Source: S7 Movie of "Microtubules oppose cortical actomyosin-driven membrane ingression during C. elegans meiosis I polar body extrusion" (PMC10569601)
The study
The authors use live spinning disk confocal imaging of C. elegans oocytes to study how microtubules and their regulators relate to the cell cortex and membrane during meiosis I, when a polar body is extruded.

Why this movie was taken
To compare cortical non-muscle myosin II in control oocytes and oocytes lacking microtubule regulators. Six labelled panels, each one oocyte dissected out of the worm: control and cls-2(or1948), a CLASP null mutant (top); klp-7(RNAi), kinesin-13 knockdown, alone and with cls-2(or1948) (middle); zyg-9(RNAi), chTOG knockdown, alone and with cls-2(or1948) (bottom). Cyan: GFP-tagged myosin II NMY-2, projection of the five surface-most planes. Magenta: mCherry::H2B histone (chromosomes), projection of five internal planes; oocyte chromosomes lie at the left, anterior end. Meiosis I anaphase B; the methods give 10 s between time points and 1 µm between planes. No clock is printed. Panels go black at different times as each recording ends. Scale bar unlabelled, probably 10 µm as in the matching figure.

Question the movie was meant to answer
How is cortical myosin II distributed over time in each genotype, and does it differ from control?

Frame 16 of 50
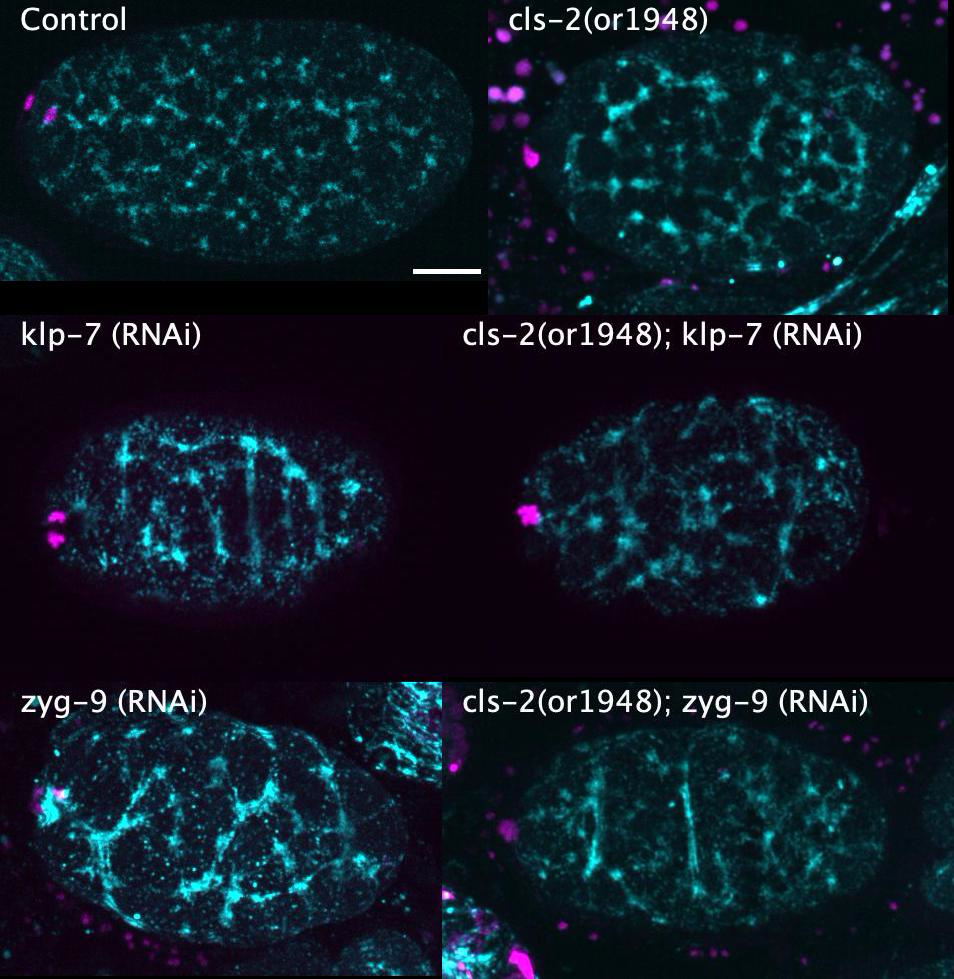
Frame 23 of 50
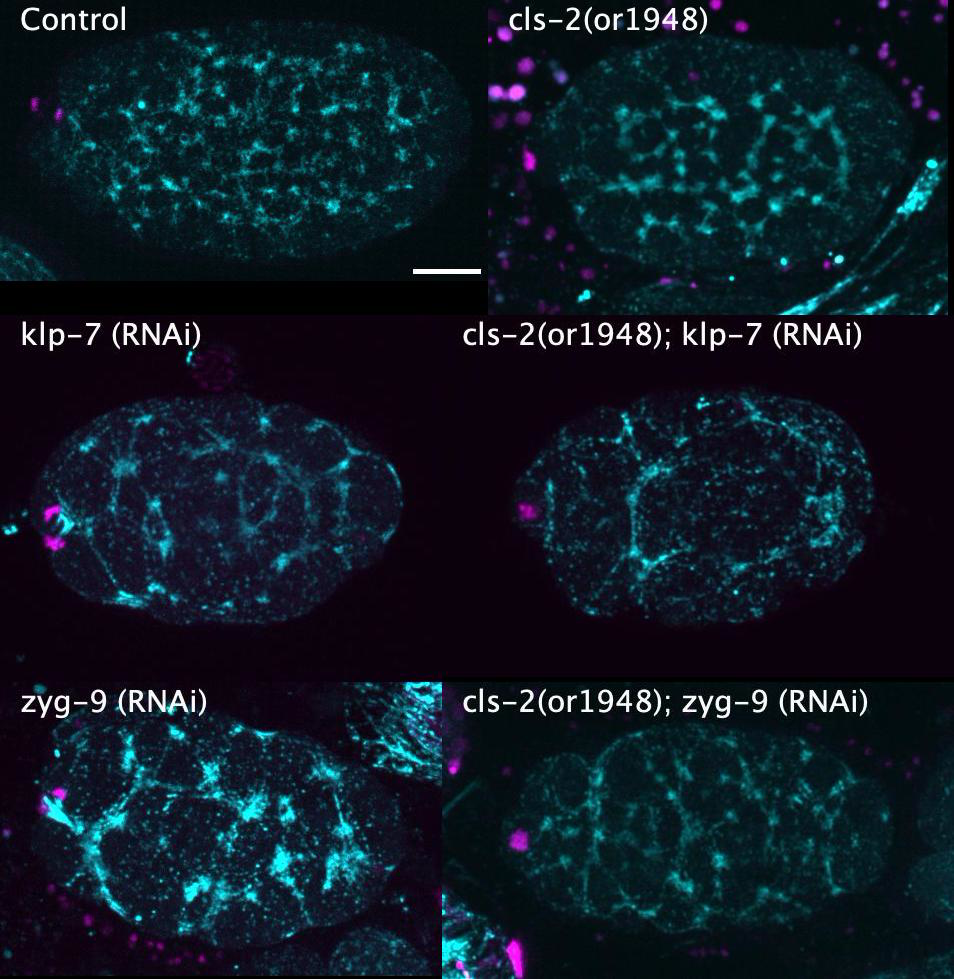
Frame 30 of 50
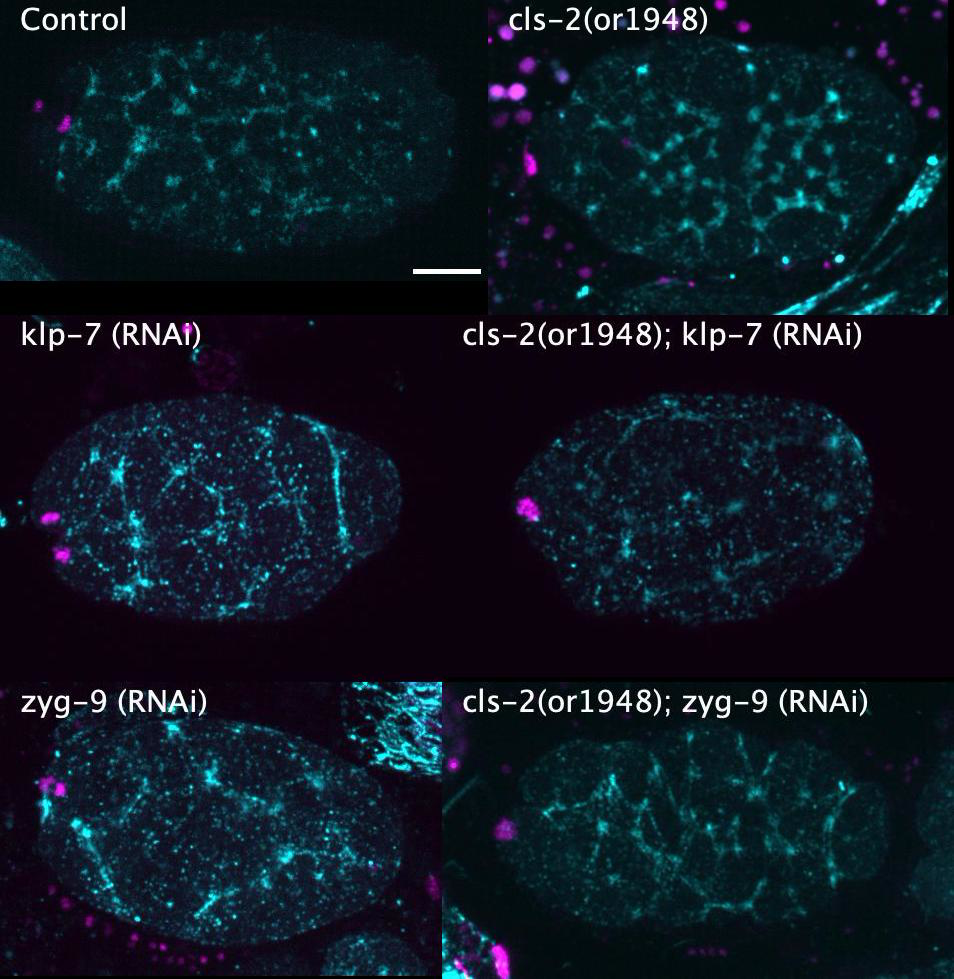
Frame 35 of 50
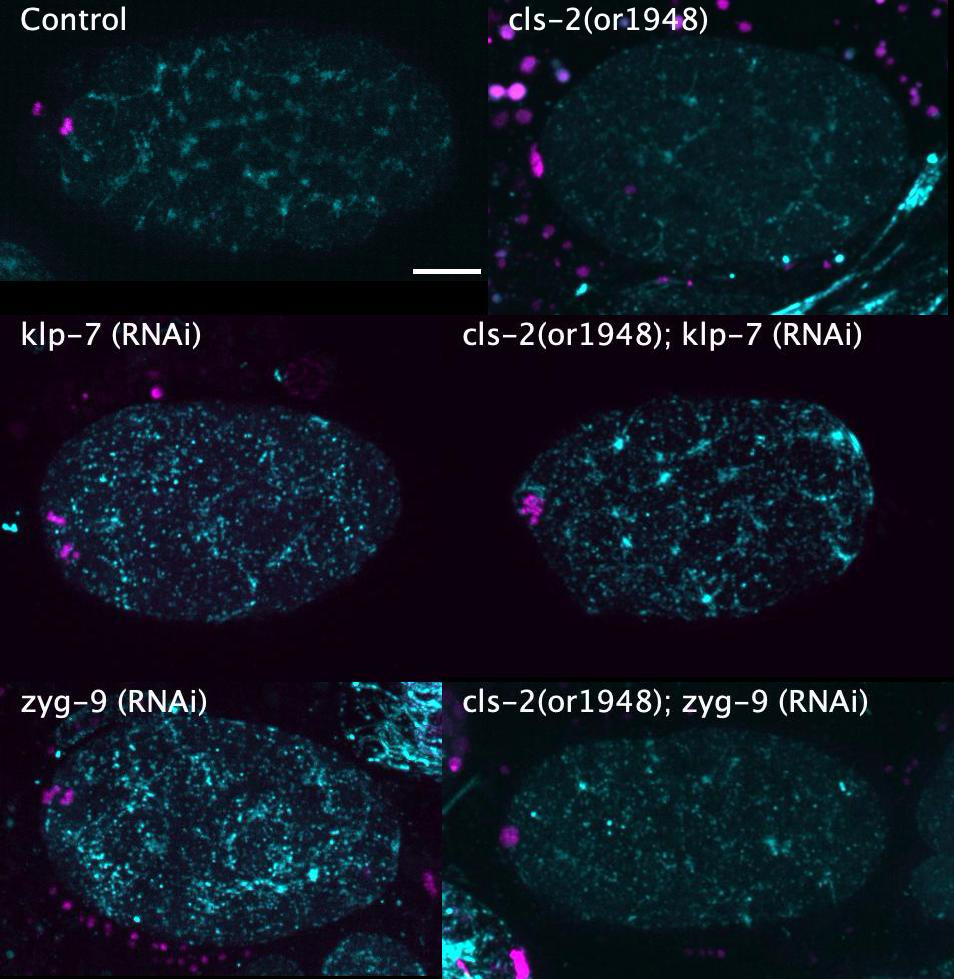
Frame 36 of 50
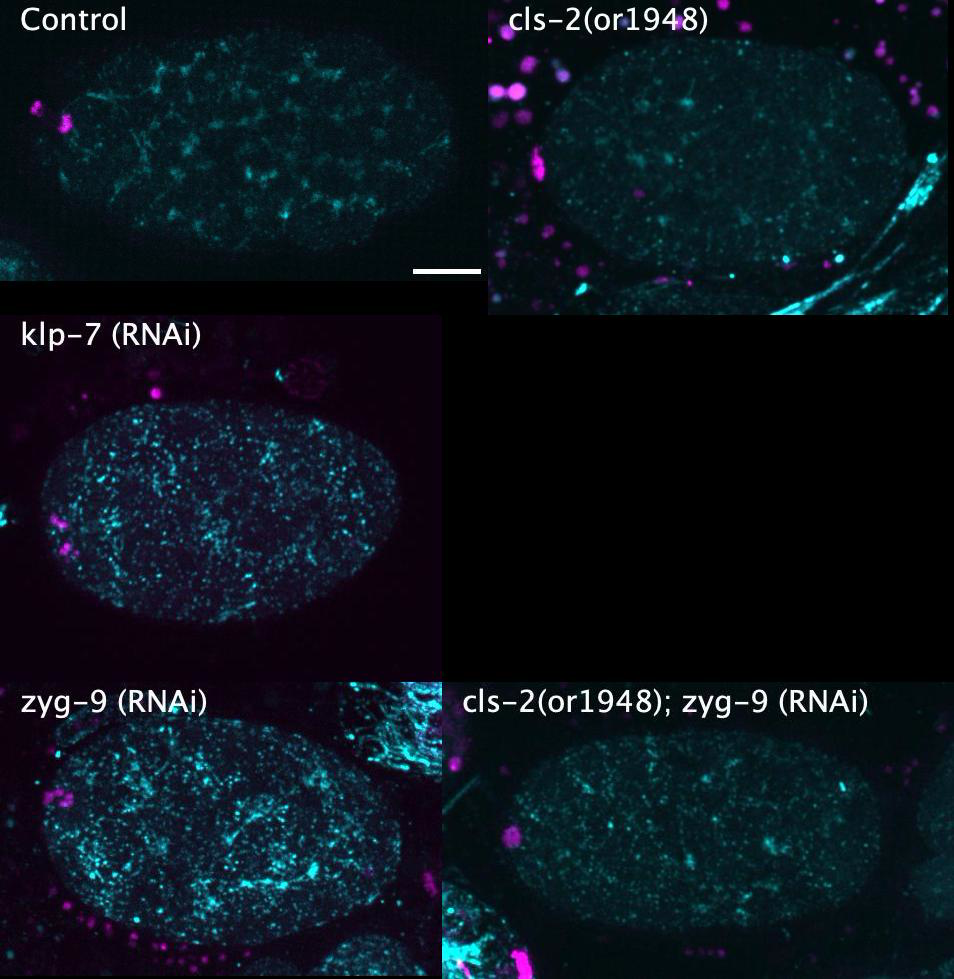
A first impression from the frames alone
Myosin bars form between side-by-side chromosome sets, one set bulges out, then returns. Seen: the two sets lie along the cortex instead of one above the other. Curved NMY-2 bars sit between them (17-26), one set occupies a rounded bulge near frames 27-30, the bars fade, and by 34-36 the outline is smooth and the sets are closer. By 43 they form one loose cluster. Inference: the ring may follow the spindle midzone even when the spindle lies parallel to the cortex, so it furrows between the sets and cannot close stably. This would separate ring positioning from ring completion.

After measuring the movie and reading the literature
Failed polar body furrow cuts between chromosomes, then regresses
In two worm eggs depleted of the microtubule-trimming motor KLP-7, a furrow cut in between the two separating chromosome sets and then relaxed, leaving both sets inside the egg; myosin was followed in one of the two.

Two tests that the interpretation needs could not be run: a midzone marker imaged with myosin, and spindle angle against outcome in many oocytes. What follows is description, with cause untested.

In a normal C. elegans oocyte the meiosis I spindle stands perpendicular to the cortex, and a myosin ring forms over the outer pole and closes between the chromosome sets. In this klp-7(RNAi) oocyte the sets instead lie roughly along the anterior cortex: from frame 8 to 24 the line joining them is 84-98 degrees from the image x axis. Myosin gathers between them (106 v 20 in flanking boxes at frame 23), a notch deepens to about 2.8 um at frame 29 and is gone by frame 33, and the sets part to 6.4 um and return to 3.3 um.

Several measurements correct the first reader. The bars do not form at frame 17; that is a focus or plane jump, and myosin between the sets is already raised at frames 3-11. Nor do they simply fade: the end-on, full-depth S8 view of the same oocyte (separation r = 0.99) keeps a deeper myosin focus between the sets at 100-127 v 34-50. The sets are also tilted in depth, though mainly side by side.

A furrow entering between the sets and then regressing is seen in 2 of 2 klp-7 oocytes where membrane or outline can be followed. The second, in S3, reaches about 11.9 um and falls to 0.7 um. Against making this a rule, 0 of 4 further klp-7 oocytes in S12 Fig show a clear band between side-by-side sets, judged by eye in stills.

So furrow position is described in two oocytes; placement by the midzone is inferred. That the geometry blocks closure has evidence against it: the S12 oocytes also have unstable or absent rings, and cls-2;klp-7 oocytes, with no clear pair of sets in those shown, extrude 0 of 10 polar bodies.

The source paper has the core. Its Discussion says rings in klp-7 mutants usually collapse into a single furrow that regresses with failed extrusion. Fig 12C shows this oocyte, Fig 10C the membrane equivalent, and S4B gives 27% extrusion, n = 11. Regressing furrows are known in related mutants, and a furrow over a cortex-parallel spindle is normal in mouse meiosis II, where rotation follows. One likely relevant klp-7 paper could not be opened. Left as new is only the orientation link, resting on two oocytes.

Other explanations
1. Sets stacked in depth with a normal ring under one: not supported; they are tilted, but lateral distance exceeds depth difference at every time point from 8 and the band lies between them. About 4%.
2. Bulge already sealed and moved out of focus: against it, separation also halves in the full-depth projection and the outline becomes smooth. About 4%.
3. Focus artefact: true for the sudden onset and part of the fading, false for the band itself.
4. The paper's reading, a ring that distorts and collapses to one furrow because microtubule or cortex control is altered: fits and needs no role for orientation. About 60% as cause of failure.
5. A damaged spindle or midzone after KLP-7 loss: compatible, untested. About 25% as cause.
6. The furrow itself turns the axis: sets are near-tangent by frame 8, before a clear notch, but myosin is already between them from frame 3 and the sets are unresolved before 8, so not excluded. About 10%.

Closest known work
Nearest: PMC10569601 (source, opened): ring collapses to a single furrow that regresses in klp-7, and Fig 12C shows this oocyte. Left as new: only the roughly cortex-parallel axis and its possible link to where the furrow enters.
PMC7571700 (opened; same lab, 2020): control ring forms over the membrane-proximal pole, then constricts between the sets (11 of 11); cls-2 rings collapse into foci or bands; mei-1 rings and furrows often regress; displaced spindles induce deep furrows. Differs: the passages read give no klp-7 experiment and no parallel anaphase axis.
PMC8448345 (opened; mouse meiosis II): furrow enters over the central spindle of a cortex-parallel spindle, between the DNA sets. Differs: the spindle then rotates and the division completes.
PMC11042349 (opened; Ran-GEF loss in C. elegans): first polar body fails and sets merge; furrow position not given in the passages read.
Gigant et al. 2017 (klp-7 loss, segregation and cytokinesis defects in oocytes): seen as a title in a reference list only; two searches did not return it, not opened. It may already describe this.

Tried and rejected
Onset of the bars at frame 17: rejected, a focus or plane jump. Complete loss of myosin by frame 36: rejected, since S8 keeps a deeper focus. First notch measurement was polluted by debris; the repeat is used on clean frames only. S3 frames 2-9 failed segmentation (area doubled), so depth is quoted from frame 10. S8's repeated frames were collapsed to 42 time points. S8 is not counted as an independent repeat. S10 and S12 klp-7 rows largely share time stamps, so they are not counted twice. Control and S12 geometry were judged by eye, not measured.

